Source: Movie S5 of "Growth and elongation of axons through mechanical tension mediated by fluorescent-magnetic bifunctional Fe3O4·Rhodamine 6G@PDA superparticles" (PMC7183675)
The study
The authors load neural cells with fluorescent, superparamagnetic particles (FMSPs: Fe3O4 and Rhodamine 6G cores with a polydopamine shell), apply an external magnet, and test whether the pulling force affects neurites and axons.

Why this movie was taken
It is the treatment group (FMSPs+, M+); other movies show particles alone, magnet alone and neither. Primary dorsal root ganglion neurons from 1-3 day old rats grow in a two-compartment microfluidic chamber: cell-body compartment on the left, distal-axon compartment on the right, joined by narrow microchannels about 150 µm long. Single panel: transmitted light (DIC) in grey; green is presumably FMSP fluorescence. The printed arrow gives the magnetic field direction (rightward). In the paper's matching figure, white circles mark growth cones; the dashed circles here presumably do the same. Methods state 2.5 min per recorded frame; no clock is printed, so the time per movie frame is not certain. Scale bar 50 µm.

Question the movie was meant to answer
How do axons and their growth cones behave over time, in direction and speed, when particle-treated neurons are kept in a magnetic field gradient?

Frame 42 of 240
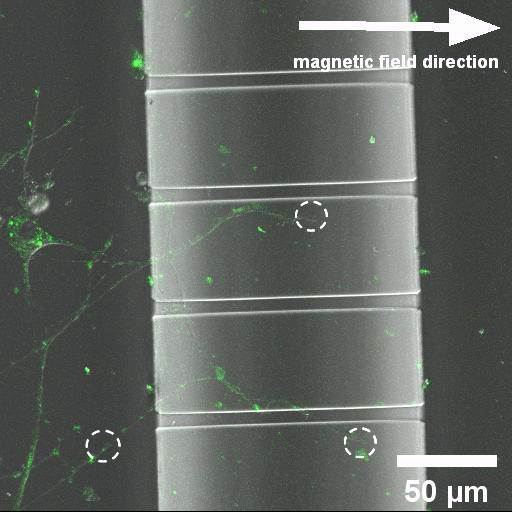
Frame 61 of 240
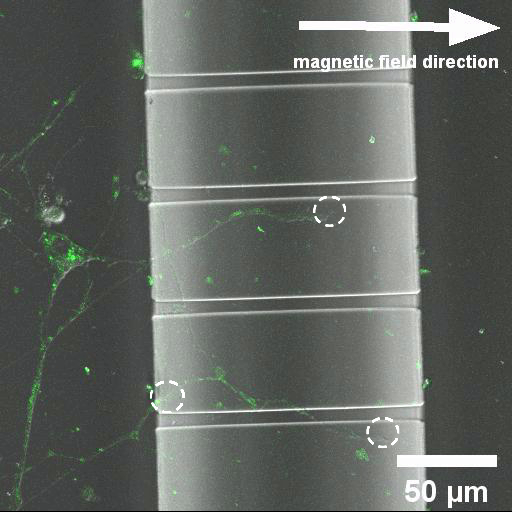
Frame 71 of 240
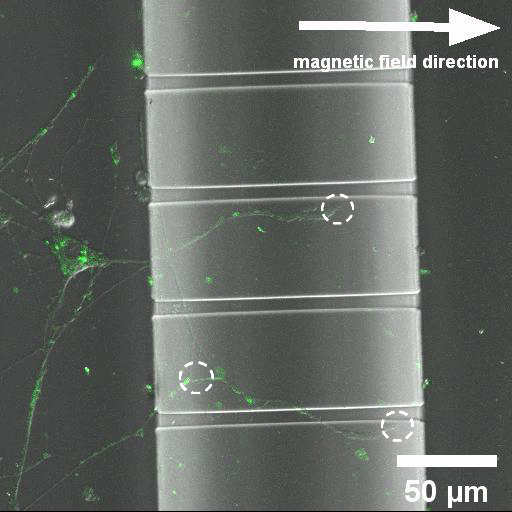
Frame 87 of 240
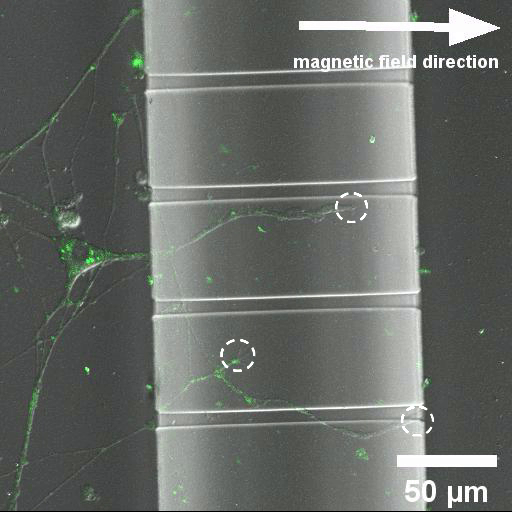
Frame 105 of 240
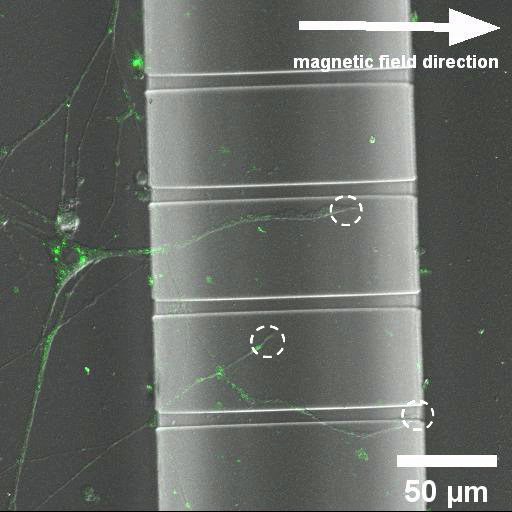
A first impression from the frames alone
The most heavily loaded 'neuron' may be a migratory non-neuronal cell. Seen: this cell is flat and angular with a clear nucleus, moves tens of µm in total, remodels from several processes to a spindle, and ends with a broad, blunt distal end just short of the wall. Continuity with the upper axon shaft is not obvious in the last frame. Established: cultured sensory neuron bodies are usually round and fairly stationary, while Schwann cells and fibroblasts are flatter and motile. Inference: the cell may have been riding the axon rather than giving rise to it. The magnet would then be acting mainly on a glial or fibroblast load, and the upper axon's own soma would be elsewhere.

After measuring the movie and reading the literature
Heavily magnet-loaded cell crawls beside nerve fibres
In one movie meant to show magnets pulling on nerve cells, one flat cell carrying many magnetic particles crawls towards a nerve fibre that was already there and its nucleus backs away from the magnet for a while; it may be a supporting cell, but no stain was made to tell it from a neuron.

No stain or dye fill exists for this cell, so its type is untested. What follows concerns one cell in one movie.

The first reader's description holds. A flat, angular, particle-filled cell with an open nucleus is the largest green body in 30 of 30 sampled frames, within the window measured. Its nucleus moves about 48 µm by frame 165, at up to 27 µm/h, with stage drift of 2 px or less. It remodels from several arms to a spindle and in the last two frames shows a blunt front about 6 µm short of the wall.

Two added facts favour a cell moving along neurites. The upper shaft already crossed the wall at frames 1-4, when three strands met it, only one of them from this cell. And between frames 165 and 201 the nucleus went back about 20 µm and the green centroid about 10 µm, away from the magnet, while the front stayed near the wall. Steady magnetic drag does not explain that, though what does is untested.

Several results go the other way. The cell is joined to the junction from the first frame. The left-running strand disappears by about frame 50, so no other soma is shown to feed the shaft. For over 80 frames the cell tapers smoothly into the shaft. Green on the near shaft is modestly higher as the dense process arrives, and a green feature then travels outward about 54 µm; that could be load leaving this cell, or another growth cone. The nucleus is round. In Movie S2, non-round loaded cells did not move significantly more than round ones (63 against 21 tracks, p = 0.19). I put a non-neuronal cell at about 55% and a neuron moving its body at about 40%.

The preparation makes glia likely in general: no removal step is stated, and a near-identical enzyme mix gave Schwann cell and fibroblast cultures that both took up magnetic particles (PMC3326704), in other culture conditions. Flat loaded cells are common by eye in S2 and Fig. 3b.

The paper does not discuss this cell; Fig. 7a follows another axon, and Fig. S1 could not be displayed. The claim that the magnet acts mainly on a glial load is not supported beyond this field and says nothing about the 173 treated axons.

Side question for the authors: S6 and S8 appear to share a chamber field (3 of 4 debris pieces at one shift).

Deciding test: βIII-tubulin, S100/Sox10 and fibronectin staining, or dye filling.

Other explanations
(a) Neuron whose flattened soma translocates along its own leading process: about 40%. For: strand from frame 1, smooth taper, outward green feature, round nucleus. Against: blunt front at the end with the shaft still there, two other early strands, strong remodelling. Reversal does not decide, since neuronal bodies can also shift under tension. (b) Macrophage or other: about 5%. (c) Steady magnetic drag as the main cause of motion (separate from identity): about 10%; the rightward component fits, the 90 min body reversal under an unchanged printed arrow does not. Field effect on this cell is untested: there is no matched cell without a magnet. (d) Drift or splice: excluded as cause (drift 2 px or less).

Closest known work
Nearest opened: PMC3326704 (passages read): Schwann cells and fibroblasts from rat spinal ganglia take up magnetic particles, as microglia do in CNS cultures. Same: non-neuronal cells take the load. Left as new here: at most one uncertain cell moving along neurites in a magnetic-pulling movie. PMC10036769 (passages read) cites the same group's 2020 ACS Chem Neurosci paper on Schwann cell migration by magnetic actuation of the same particles (title only, not read). Abstracts only: PMC5368970 (magnetised Schwann cells driven by a field), PMC2869227 (microglial uptake in mixed cultures), PMC3241675 and PMC3445819 (Schwann cells migrating along axons; the latter opened, no passage matched), PMC11022966 (magnetic pulling on DRG explants).

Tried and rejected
Round against non-round motility in S2: no significant difference; jitter of a few µm may hide one; no positive control. Green on the shaft as a test of load transfer: inconclusive, since the ridge sometimes jumps to neighbouring neurites (frames 135, 159), the near-wall value rises modestly at 87-99, and an outward green feature starts at about frame 95. I therefore withdraw 'no load enters the shaft'. The tenfold rise left of the wall (29 to 301) is partly the cell body itself entering the window. Ridge width: too noisy. Fixed-position debris check failed (wrong positions), replaced by phase correlation. S6/S8 whole-field registration and body templates ambiguous.

